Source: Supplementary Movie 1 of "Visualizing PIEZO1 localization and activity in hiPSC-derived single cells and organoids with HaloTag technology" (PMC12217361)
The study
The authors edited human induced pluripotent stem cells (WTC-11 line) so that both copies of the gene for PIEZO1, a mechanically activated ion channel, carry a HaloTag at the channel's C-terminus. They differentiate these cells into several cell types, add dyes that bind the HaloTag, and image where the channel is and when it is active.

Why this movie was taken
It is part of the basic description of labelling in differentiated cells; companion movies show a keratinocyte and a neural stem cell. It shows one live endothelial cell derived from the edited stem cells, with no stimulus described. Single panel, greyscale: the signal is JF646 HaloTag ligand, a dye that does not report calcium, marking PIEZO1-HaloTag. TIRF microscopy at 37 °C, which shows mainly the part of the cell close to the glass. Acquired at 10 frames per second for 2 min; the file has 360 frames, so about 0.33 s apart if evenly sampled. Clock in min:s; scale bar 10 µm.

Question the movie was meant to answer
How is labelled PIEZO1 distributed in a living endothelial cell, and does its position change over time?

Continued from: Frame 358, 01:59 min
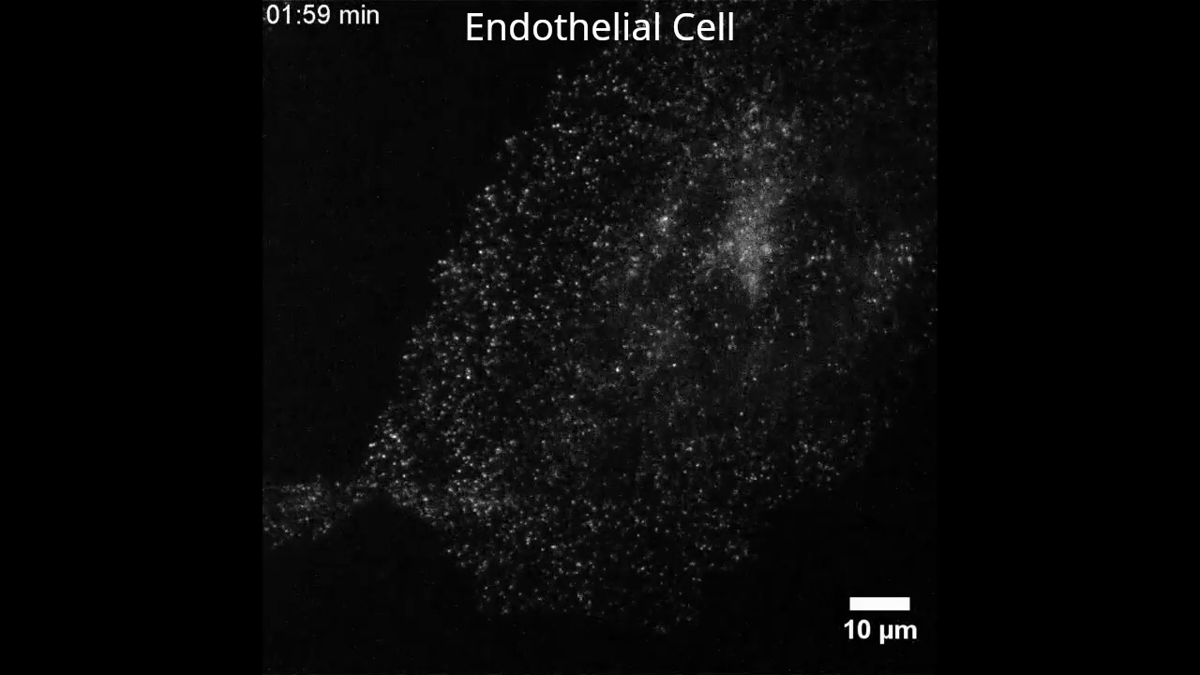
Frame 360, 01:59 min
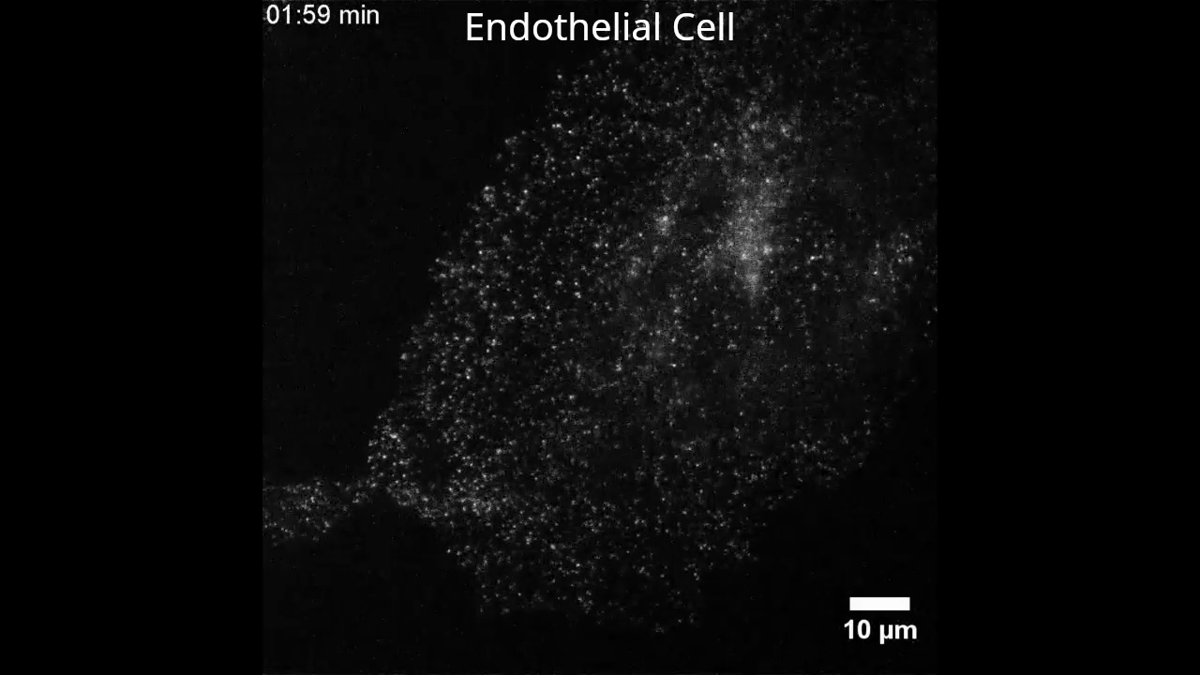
PIEZO1 shows no net redistribution in this last step, which spans only about two-thirds of a second if frames are evenly spaced. The interval is short enough that roughly two-thirds of the puncta, including the main one at the haze edge and several in the margin, can be matched within about a third of a micrometre, while many fainter neighbours shift, dim or appear. At the diffusion rate reported for PIEZO1 in mouse neural progenitors (PMC6685976), a mobile channel would move about 0.4 µm in this time. Such partial matching is therefore expected from diffusion, and holding position this briefly does not prove tethering. Blinking and noise probably explain part of the change among faint spots.

The dense band where the process joins the cell body, the perinuclear patch and the cell outline are unchanged.

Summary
PIEZO1 is a trimeric, tension-gated cation channel that helps endothelium sense flow. In this unstimulated cell, JF646-labelled PIEZO1-HaloTag lies in well over a thousand puncta across the adherent surface, dense in the thin margin and narrow process at 00:00. Hazy central signal with a bright patch probably includes internal compartments.

By 00:14 the puncta had largely rearranged while the cell outline barely moved, and within two to three seconds more than half no longer had a counterpart in place. Followed puncta wander without net direction at an apparent 0.03 to 0.04 µm²/s early on, about half the rate reported in mouse neural progenitors (PMC6685976). Lateral diffusion is the likeliest cause, with vesicle traffic and blinking possible contributors. The cell-wide distribution persisted to 01:59, without a wave, directed flow or polarised accumulation. A minority of sites, spread over the margin, body, haze edge and beside the central patch, kept their place; about fifty were occupied almost throughout. Signal fell steadily from the start, by 01:59 to a little under half in the margin and a third in the haze, most simply through bleaching. Against that trend, a compact spot on the patch's flank nearly doubled in brightness by 00:59, faded after 01:09, almost vanished by about 01:24, partly returned by 01:29 and weakened again from 01:44. This suggests compartment movement rather than export.

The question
The movie answers the distribution part clearly for one cell's glass-facing region: PIEZO1 is dispersed in puncta, dense in the margin and process, with extra central signal probably from inside the cell (00:00, 00:29, 01:59). It also answers that position changes: most puncta wander locally within seconds, the overall pattern persists, and of those followable for 5 s a quarter (early) to two-fifths (late) stay put. That share is approximate, because slow puncta are easier to follow, and its rise need not mean channels become arrested, since bleaching changes which puncta can be followed. Exact diffusion rates and mobile fraction need the full ten-per-second recording. Single channels, clusters and near-membrane vesicles cannot be separated, and JF646 does not report channel activity.

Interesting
First, PIEZO1 occupies a site at the haze edge from 00:00 to 01:59, although its puncta rearrange and briefly condense around 01:29. Its peak brightness hardly falls while its surroundings lose over half, and one margin punctum does not dim at all. Replenishment by exchange, a corral, an adhesion or a vesicle docking zone could explain this; the margin punctum could also be a particle. Persistence is fairly certain, the mechanism is not. Co-imaging paxillin, actin and endosome markers, with single-particle tracking and photobleaching of one site, would test it.

Second, PIEZO1 stays about twice as dense where the process joins the cell body as in the neighbouring margin, throughout the movie. Folded membrane, cell overlap or local retention could explain this; the enrichment is fairly certain, its cause is not. A membrane dye would correct for membrane amount, and cutting the process or inhibiting myosin would test whether tension matters.

Third, the perinuclear patch gains, loses and partly regains a compact spot at one place. It may be a Golgi or endolysosomal compartment moving relative to the glass. The brightness changes are clear; the compartment's identity is not, and autofluorescence could contribute. Organelle markers, an unedited dye-treated control and volumetric imaging would help.

